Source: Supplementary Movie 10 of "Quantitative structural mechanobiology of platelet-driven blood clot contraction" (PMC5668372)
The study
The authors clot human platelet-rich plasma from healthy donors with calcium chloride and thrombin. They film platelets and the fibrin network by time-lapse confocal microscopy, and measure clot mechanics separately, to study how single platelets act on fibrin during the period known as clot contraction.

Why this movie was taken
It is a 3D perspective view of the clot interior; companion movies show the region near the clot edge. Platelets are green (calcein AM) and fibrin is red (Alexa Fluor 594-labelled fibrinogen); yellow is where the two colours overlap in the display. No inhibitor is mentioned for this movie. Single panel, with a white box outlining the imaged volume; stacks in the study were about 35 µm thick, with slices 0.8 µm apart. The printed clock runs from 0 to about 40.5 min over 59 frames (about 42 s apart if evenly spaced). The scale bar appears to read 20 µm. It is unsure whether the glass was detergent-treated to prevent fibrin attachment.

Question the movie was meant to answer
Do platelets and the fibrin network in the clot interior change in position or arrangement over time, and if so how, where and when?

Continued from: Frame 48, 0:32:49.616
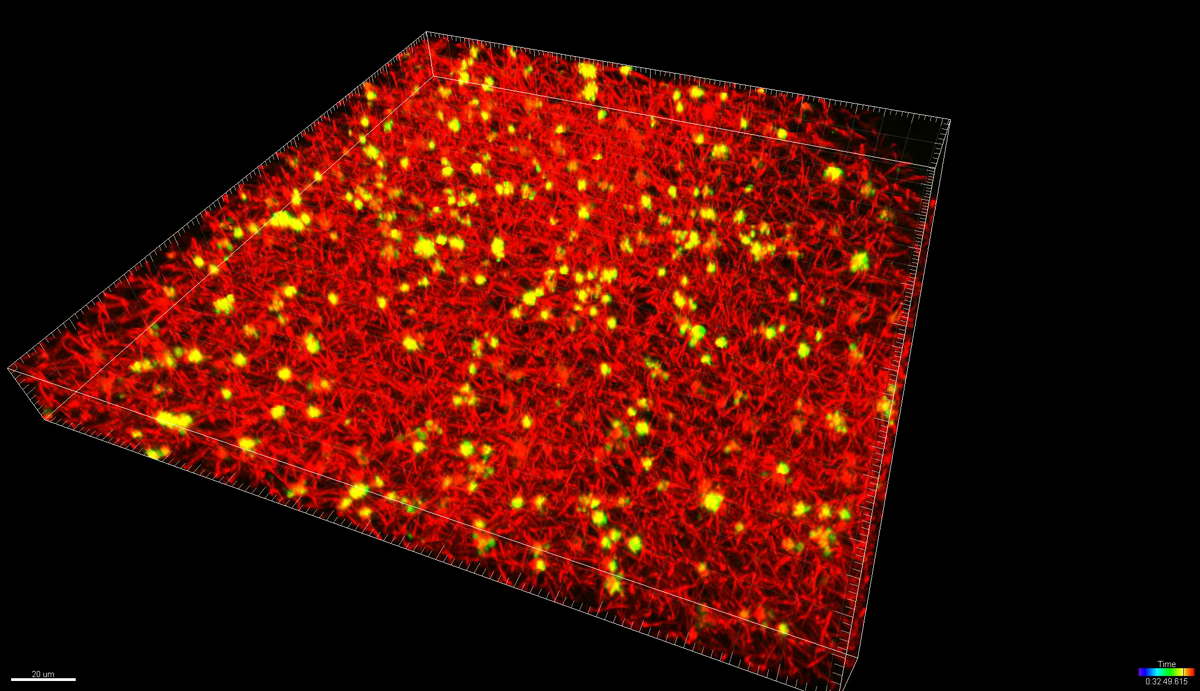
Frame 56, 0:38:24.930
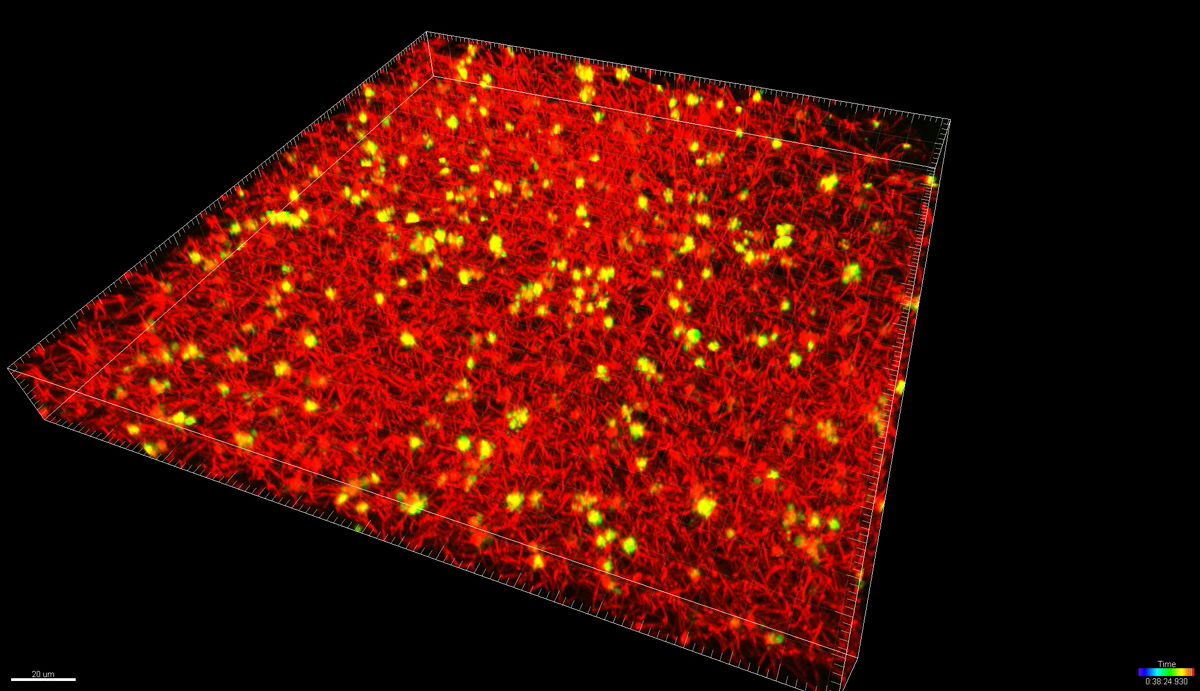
The right-hand network is still being drawn toward the front-left, but more slowly, while the clot as a whole tilts back. Platelets there cover about 3–5 µm in 5.6 min, largely keeping their neighbours, as expected if the remaining fibrin increasingly resists actomyosin traction or the pull is weakening.

Left-side platelets instead shift together by roughly 1.5–2 µm between about 33:30 and 37:40. The same clot seen from the side shows that this is a rise rather than backward movement: the left and front lift while the back-right sinks by about 1 µm. Opposed motions rule out simple translation, so the sheet is rocking as well as shortening, perhaps because it is no longer held from below at the back-right.

The new two-lobed body beside the back-right cluster gains signal without its neighbours visibly converging, so entry into view is likelier than aggregation, and new platelets also appear at the right margin as outside clot follows. Many resident platelets do the opposite: on the left, compact cells turn broad and lobed within a minute or two and then dim, leaving fibrin-rich patches, while close neighbours stay bright. That uneven timing points to loss of dye cell by cell rather than uniform bleaching. The fibrin mesh stays open, without wholesale compaction.

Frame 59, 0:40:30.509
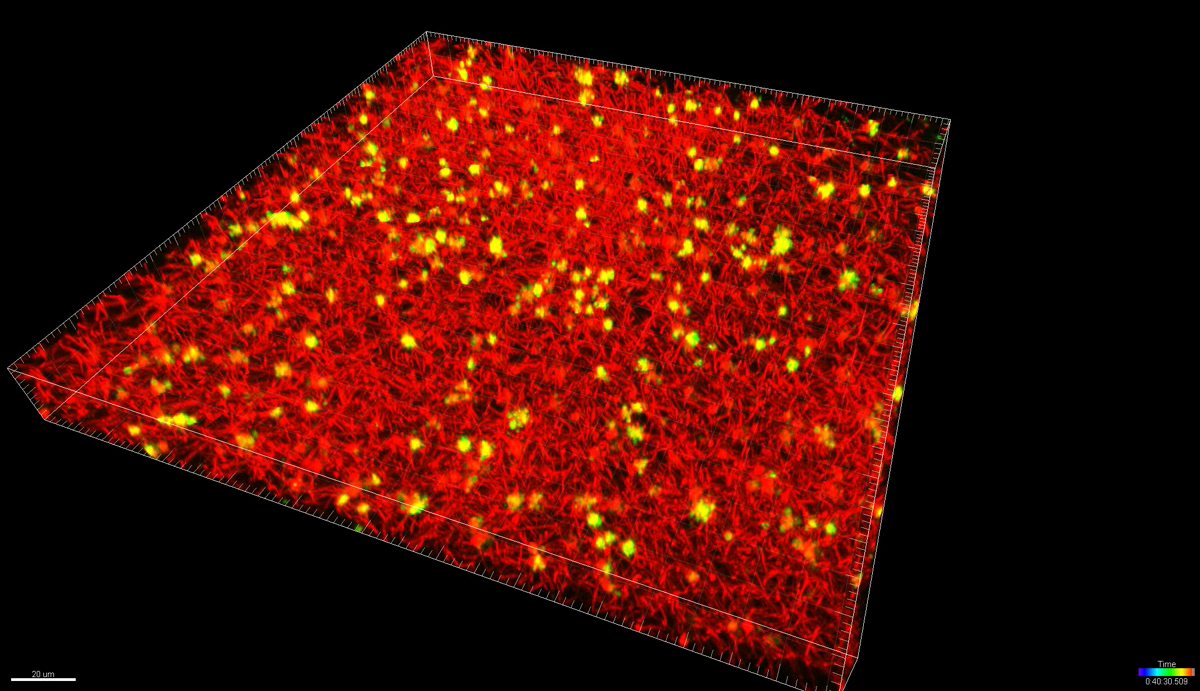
The pull toward the front has nearly stalled, and the clot is mainly settling downward. Right-side platelets appear to shift 1–3 µm frontward in 2.1 min, but a side view of the same clot shows almost no forward travel over most of it, about half a micrometre at the back-right, and sinking everywhere, by more than 1 µm there. Leftward creep on the right is only about 0.3 µm/min. This fits traction that has weakened or is balanced by the stretched fibrin.

The back-right corner gains fibres and calcein-loaded platelets as the lifted lower face comes down, although an empty wedge remains beneath it. Nearby, the two-lobed platelet body becomes a single irregular mass within about 1.5 min. Local retraction could do this, but so could another cell moving into view. Resident platelets continue to dim while newcomers are bright.

Over 40 min the interior has been transported and unevenly deformed as a connected network, with a partial detachment, a recoil and a slow return. Median spacing between neighbouring platelets has stayed about the same, so this movie alone does not show strong compaction or isolate single-platelet pulling.

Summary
Thrombin-made fibrin and activated platelets form one connected elastic material. From other work, platelets grip fibrin through αIIbβ3 and pull with actomyosin through filopodia. At 0:00 the mesh is already formed, and fibrin signal then rises over the whole field, fastest in the first 6 min, probably from late polymerisation. Until about 11 min the interior creeps toward the front and sinks slightly, with most platelets keeping their neighbours and a few pairs closing. From about 13 min the back-right corner lifts. A side view of the same clot shows its lower face peeling upward over an empty wedge, with the corner nearly clear by 15:21. The right side recoils inward at the same time, fastest near 17 min, while the front-left hardly moves. From about 25 min network gradually returns over the gap. By 40:30 lateral travel has nearly stalled and the clot is settling.

The large right-hand body slows from about 1.6 µm/min at 17–23 min to 1 µm/min by 28 min and about 0.5 µm/min at the end. Many resident platelets meanwhile turn from compact and bright to lobed and dim, one by one.

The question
Yes. Platelets and fibrin in the interior change position, mostly together, and most strongly on the right from about 12 to 33 min. Between about 10 and 28 min the right half shortens from side to side by about 10% and the left half by about 5%. Tilt and depth movement weaken these figures, but the burst on the right exceeds anything rigid drift could give. Local rearrangement is limited: a few clumps form, chiefly in the first 6 min, but median neighbour spacing stays the same. Simulations of contracting clots also place clusters more toward the edge than the core (PMC10449797). The frames do not resolve platelets pulling fibres, and without an inhibitor they cannot prove traction as the cause.

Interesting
1. The fastest inward movement coincides with the peeling. Detachment may release tension that platelets had already stored in the fibrin, so the speed of movement need not report the strength of traction. I am confident of the gap and the timing, less so of the cause. Beads fixed to the glass, treated versus untreated glass, and blebbistatin would test it.

2. On the nearly still left side, about half of the tracked platelets lose more than half of their bright calcein core between 28 and 40 min. Cells convert within a minute or two at different times, keep their fibrin, and sit beside unchanged neighbours, so uniform bleaching or depth loss alone is unlikely. Procoagulant ballooning with membrane leakage is possible, as is spreading. Confidence is moderate for the change and low for its nature. Annexin V and a second, stable platelet label would separate these.

3. Fibrin signal ends roughly 1.4 times its starting level, a figure like the 1.4-fold density gain after 30 min reported for contracting clots (PMC10449797), yet more than half of it comes in the first 6 min, before the large movements. Polymerisation may therefore be mistaken for compaction. Confidence is moderate. A platelet-free or blebbistatin-treated clot imaged the same way would show how much is left.

